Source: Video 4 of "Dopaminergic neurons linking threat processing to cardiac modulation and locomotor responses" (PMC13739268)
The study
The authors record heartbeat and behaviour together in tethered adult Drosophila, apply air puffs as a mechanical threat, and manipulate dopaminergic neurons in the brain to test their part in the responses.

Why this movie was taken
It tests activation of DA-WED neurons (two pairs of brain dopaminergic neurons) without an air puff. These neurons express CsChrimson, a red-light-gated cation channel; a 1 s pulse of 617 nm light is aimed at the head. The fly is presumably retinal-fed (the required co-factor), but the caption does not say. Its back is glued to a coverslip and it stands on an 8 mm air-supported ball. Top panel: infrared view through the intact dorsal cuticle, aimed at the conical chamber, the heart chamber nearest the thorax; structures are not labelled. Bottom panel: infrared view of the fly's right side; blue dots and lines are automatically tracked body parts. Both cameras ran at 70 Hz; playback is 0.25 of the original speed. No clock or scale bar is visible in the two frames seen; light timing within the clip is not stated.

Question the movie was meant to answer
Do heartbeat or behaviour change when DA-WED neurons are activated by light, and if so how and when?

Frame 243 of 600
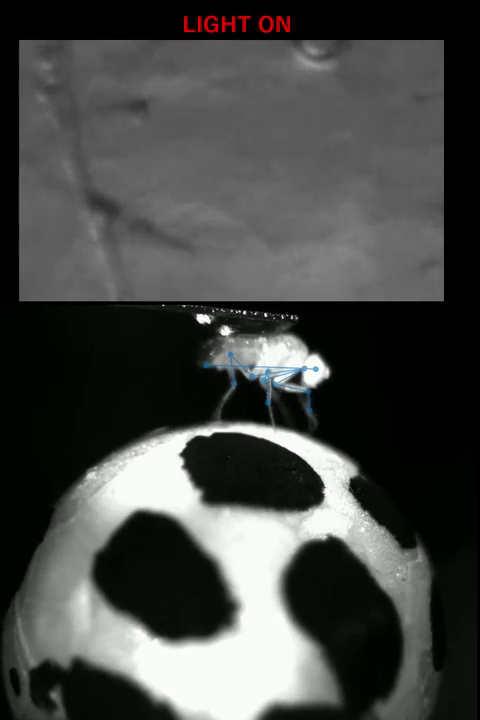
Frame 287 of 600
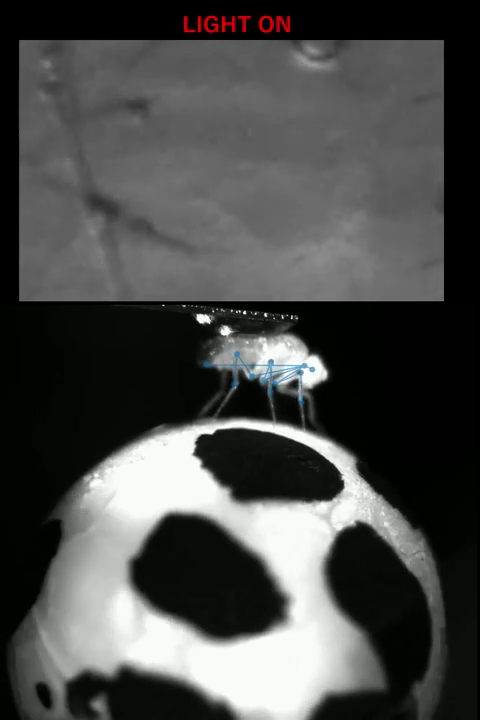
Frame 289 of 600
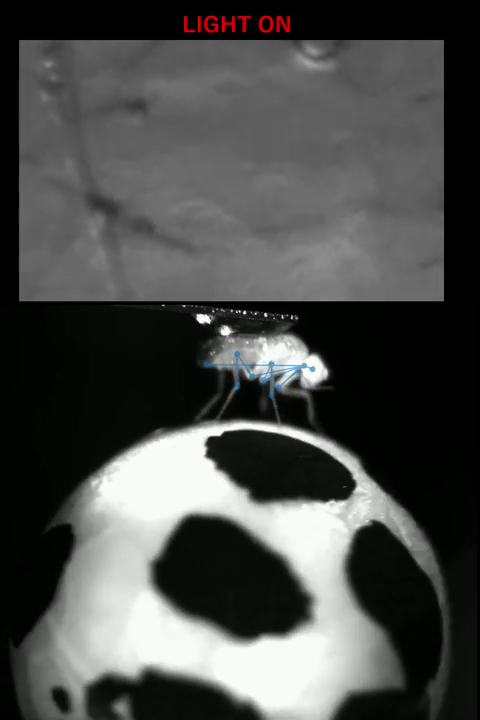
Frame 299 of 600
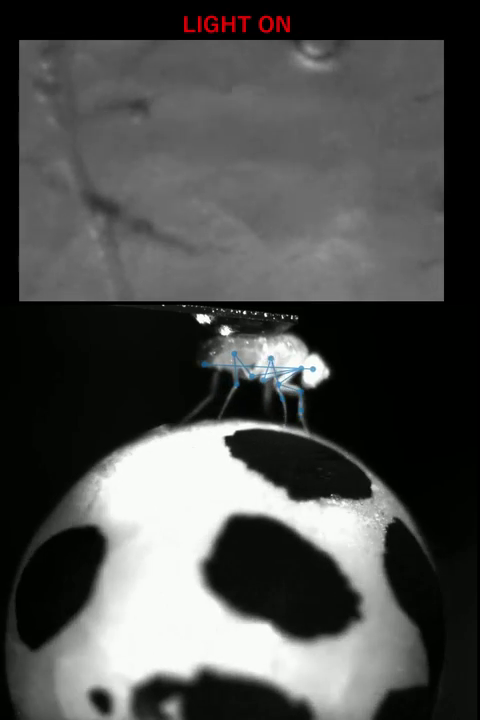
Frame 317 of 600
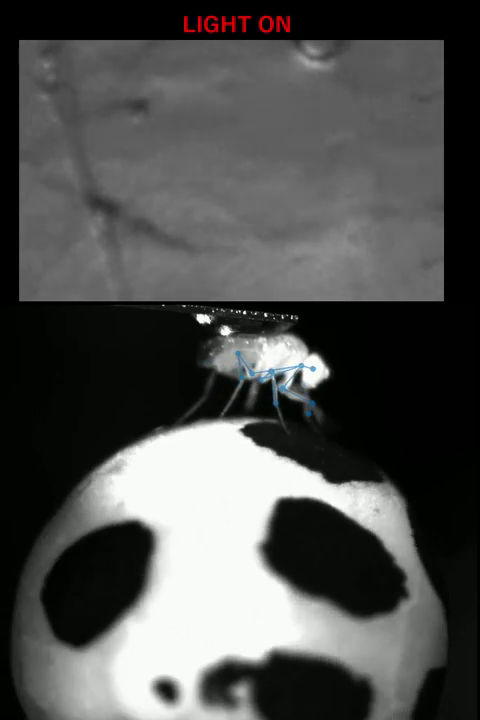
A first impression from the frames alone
The fly drops grooming and starts sustained walking within about 0.2 s of light, with no air puff. Seen: for about 1.9 s before the light the fly rubs its forelegs and the ball barely moves. After the light reaches it, the forelegs part within about 65 ms, the right foreleg takes a stance by about 0.12 s, and the ball rolls from about 0.2 s. Known: CsChrimson depolarises neurons under 617 nm light, and modulatory dopamine effects usually need tens to hundreds of milliseconds. Inference: two pairs of brain dopaminergic neurons may be enough to switch the fly from grooming to locomotion. One fly with no light-only control cannot exclude vision, heating or a spontaneous bout.

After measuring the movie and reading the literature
Light-driven fly stops grooming, turns and walks
In one filmed trial a tethered fly that had been rubbing its front legs put a foot down about 0.1 seconds after a light meant to switch on four brain dopamine cells, and turned the ball from about 0.2 seconds, but the authors' group data already show that these cells promote walking and found no general suppression of grooming.

What limits this comes first: it is one trial of one fly, and the tests that would assign a cause (repeats, retinal-free and genetic controls, blind flies) cannot be run from the movies. None of the three movies opened repeats the condition.

Before light the fly rubs its forelegs, with pauses, while its other legs stay planted and the ball hardly moves. The light reaches the image at frame 242 and leaves at 366, and the 71 distinct behaviour frames between match a 1 s pulse at 70 Hz. The right foreleg is in stance at 100-114 ms, the ball starts moving at about 0.21-0.26 s, and multi-leg stepping is clear by about 0.3 s. Movement lasts to the end of the clip. So the first reader's description is right, with three cautions. The forelegs were already nearly still in the last few frames before light. Foreleg separation also occurs in ordinary grooming. And the movement is not straight walking: fitting the ball as a sphere shows that the lit second is mostly a turn, about 338 px of yaw against 106 px forward, with forward roll dominating only after light off.

The source paper already has the main result. Retinal-fed flies walked more than retinal-free flies under the same red light (N=12 and 13), and silencing reduced puff-evoked walking. This makes vision or heat alone a poor explanation at group level, but cannot exclude chance or light in this trial. The paper also tested grooming and found no significant suppression by activation. The better reading is that the cells promote walking and that walking displaced grooming here; a dedicated switch from grooming is not supported. A test restricted to flies grooming at light onset was not found in the passages read.

One result went against me. I had thought video 5, where light acts on the heart, responded only after 0.8-0.9 s, which would suggest that DA-WED cells bypass the heart. A closer look shows a ball shift and posture change by about 0.13 s after that flash, then a pause. The latency argument is withdrawn. The heart panel here cannot help, because it does not run in step with the behaviour panel.

Figure images could not be opened, so a latency visible in the plotted curves is not excluded. The event is real, its cause is mostly explained by the paper, and the turn-first detail rests on one trial.

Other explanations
1) Visual or startle response to the light, about 15%. FOR: the early response is mostly a turn; video 5 also moves within about 0.13 s of a flash; retinal-free flies walked modestly more after GREEN light in the cardiac experiment. AGAINST: 1 uW/mm2 only; retinal-fed flies walked more than retinal-free flies under the same red light. 2) Spontaneous bout, about 13%. FOR: one chosen trial; foreleg slowing just before light. AGAINST: 0 walking bouts in 2 s of baseline and longer earlier pauses led to none, though 0 in 2 s says little about the base rate. 3) Heating, about 1% (low intensity; inference). 4) Splice or display artefact in the behaviour panel, about 1%. 5) Cardiac feedback starting the walk: not testable here; only one or two beats fit into 0.2 s (inference), but the early movement in video 5 goes against using latency to rule it out.

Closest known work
Nearest: PMC13739268 (source, opened): same cells, light and movie; reports walking and no grooming suppression. What is left is a single-trial description: about 0.1 s foreleg stance, about 0.2 s ball motion, turn first. PMC4235261 (opened, passages): adult dopaminergic neurons support locomotor initiation; broad driver, slow thermal activation, CASK-beta mutants. PMC13675010 (opened, passages): single larval dopaminergic neurons acutely alter locomotion, mostly more bending and lower speed, and genetic controls also respond to light; larva, other cells. PMC9605690 (opened, passages): descending-neuron activity in walking and grooming, fast transitions noted; no dopamine manipulation. PMC5882849 and PMC10345120: abstracts only.

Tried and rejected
1) My earlier claim that walking starts too soon for the heart to cause it, by contrast with 0.8-0.9 s in video 5: withdrawn. Checks show video 5 already shifting the ball about 20 px by 0.13 s after the flash. 2) Timing the heartbeat against walking: the heart panel has 467 distinct frames against about 343-350 for behaviour, so the panels do not run in step; a diastolic pause at about frames 231-255 cannot be placed before or after the light, and correlation did not fix the offset. 3) Foreleg separation as a latency marker: it recurs during grooming. 4) Frame differences in videos 1 and 5: dominated by flicker; block matching replaced them for video 5, with low correlation (below 0.65) after frame 320. One script failed.

